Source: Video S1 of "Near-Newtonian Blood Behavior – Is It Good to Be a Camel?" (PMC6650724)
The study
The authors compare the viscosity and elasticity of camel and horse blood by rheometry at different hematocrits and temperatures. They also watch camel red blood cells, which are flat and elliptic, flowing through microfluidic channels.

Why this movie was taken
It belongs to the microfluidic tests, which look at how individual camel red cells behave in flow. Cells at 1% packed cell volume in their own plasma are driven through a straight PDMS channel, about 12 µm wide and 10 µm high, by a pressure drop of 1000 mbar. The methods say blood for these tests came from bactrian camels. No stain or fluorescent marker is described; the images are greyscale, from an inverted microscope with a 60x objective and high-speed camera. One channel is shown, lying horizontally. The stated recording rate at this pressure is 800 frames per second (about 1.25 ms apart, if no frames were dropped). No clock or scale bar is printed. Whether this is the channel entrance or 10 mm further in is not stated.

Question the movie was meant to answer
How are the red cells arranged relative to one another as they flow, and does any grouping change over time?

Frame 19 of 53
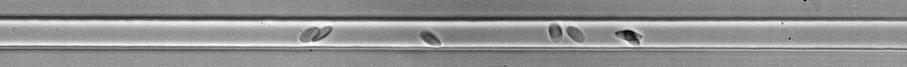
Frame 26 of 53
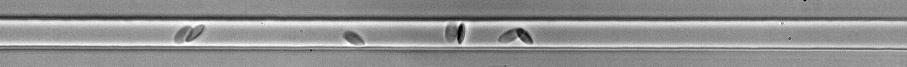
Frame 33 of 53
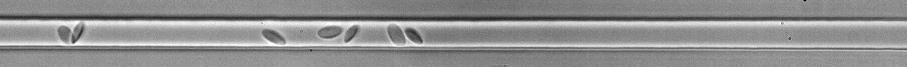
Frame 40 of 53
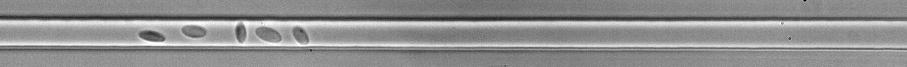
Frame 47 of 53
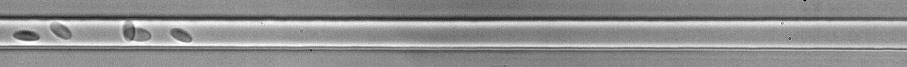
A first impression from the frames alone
A tiny sideways shift goes with a very large speed gain, so lateral position alone cannot explain the release. The disc travels at a nearly constant 18-19 px per frame for about 28 frames and nearly stalls between frames 29 and 30 as it turns dark and steep with its trailing tip at the wall. It then runs at about 28-30 px per frame. Its centre rises only about 2-3 px in a channel about 47 px wide. For a parabolic profile, that shift predicts a gain of under about 10 percent, not half again or more. Probably the trailing tip was rubbing in a thin wall layer and let go, or the disc also left the floor or roof. The neighbours do not slow at the same moment, so a timing error is unlikely. The sudden switch looks more like release from wall friction or weak tip attachment than gradual lift.

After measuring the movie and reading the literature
A slow camel cell flips, then speeds up
One camel red cell gliding slowly beside a channel wall dropped to half speed as it turned edge-on, then ran about 60% faster after moving only about 1 µm sideways; a change in its unmeasured depth is the likeliest reason.

The decisive test, the cell's depth in the channel, could not be run: there is one view and one movie. The event is real; its cause is inference.

Camel red cells are stiff flat ellipses, each carried at a speed set by where it sits in the flow. One disc rides beside the lower wall at 11.1 px per frame for 22 steps, the slowest of nine tracked stretches relative to a mid-depth profile. It then turns dark and edge-on, drops to about half its speed and accelerates: 9.5, 5.5, 10.8, 15.3, 16.0, 16.6, 17.1, settling near 17.7. Cross-correlation agrees, and the neighbours keep pace, so no frame was lost. "Nearly stalls" is too strong, and recovery has a tail of several frames.

The first reader's arithmetic holds. The centre moves 1.6-2.6 px, about 0.7-1.1 µm. A 12 by 10 µm duct then predicts a gain of 3-13% even with generous errors in centre line and scale, against a measured 45-60%.

The proposed cause, a rubbing or stuck trailing tip, fares worse. In the slowest step that tip moves 7.4 px and the leading end about 4.2 (by eye), and the cell steepens when a caught tail should flatten it. But evidence is not one-sided: the tip is closest to the side wall at that moment and is the slower end during recovery, so side-wall drag remains a serious rival at about 25%.

My best reading, about 50%, is depth. A disc about 2 µm from floor or roof would travel this slowly. Turned on edge, its half-width of about 2.5 µm no longer fits, so it would be pushed inward. Cell C also slows during a turn and later runs faster at the same lateral position, though only by about a tenth, and partly hidden by a neighbour. Counts limit the idea: of five turns in three cells, two are followed by a lasting gain; none of cell E's three is. So flipping alone does not cause speeding, and I claim this only for a disc already close to a wall. Image sharpness gives no clear depth signal, and a free-rotation model was inconclusive because its own controls fitted unevenly.

"Pole-vault" lift is already described for rods near walls (PMC5869621), and wall tumbling displaces sperm (PMC6527678). The source paper uses this film to show that clusters are temporary; the passages found and Figure 6 do not show this speed change. What remains new is one timed record of a red cell's release, of modest interest. Defocus-calibrated or side-view imaging would settle it.

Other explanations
1. Drag from the nearby side wall without attachment (about 25%), perhaps together with a depth change. For: tip about 1 µm from the wall, closest at frame 30, gap then opening to about 3 µm; trailing tip slower in steps 31-34. Against: a cell farther off centre is faster (1 cell, and a smaller one); the tip nearest the wall slows least in the slowest step.
2. Side-wall friction or weak attachment of the trailing tip, as proposed (about 10%). For: the tip enters the wall's bright edge at frame 30, and lags afterwards. Against: it is not pinned (7.4 px against 4.2 for the leading end), and a caught tail should flatten the cell, not steepen it.
3. Brief snag of the leading edge on a floor or roof defect (about 10%). For: single sharp event, leading end slows. Against: other cells pass the same x without slowing, though perhaps not at that depth.
4. Free (Jeffery) rotation without wall contact (about 5% as sole cause). Fits: disc 5.1 deg rms, two turns of cell E 7.7 and 2.6 deg. The control fails unevenly, so the test decides nothing.
5. Timing, tracking or splice error: excluded.

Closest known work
Nearest, opened: PMC5869621. Its text says a rod in shear near a wall is known to show pole-vault rotation that lifts its centre through excluded volume. Same: turn coupled to lift from a wall. Differs: simulated Brownian rods, no red cell, no duct, no speed trace. What is left as new is one timed speed record of a red cell doing something that may be this.
PMC6527678 (opened): sperm tumble in high shear at a channel wall and end farther from it than their width predicts.
PMC5712576 (opened): hardened red cells tumble and stay near vessel walls in vivo.
PMC8541681 (search listing only): migration of human red cells in a microtube.
PMC6650724: source, opened.

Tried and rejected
Timing error: neighbours steady. Pure lateral shift: predicts 3-13%. Pinned trailing tip: it moved most in the slowest step. General rule that a flip gives a lasting gain: only 2 of 5 turns. Free-rotation fits: inconclusive (a check failed with a script error). Contrast as a depth gauge: mixed with tilt. Correction to my first version: "cell E" and the "thin neighbour" are one cell, and "C" and "ellipse" are one cell, so they are not independent controls.

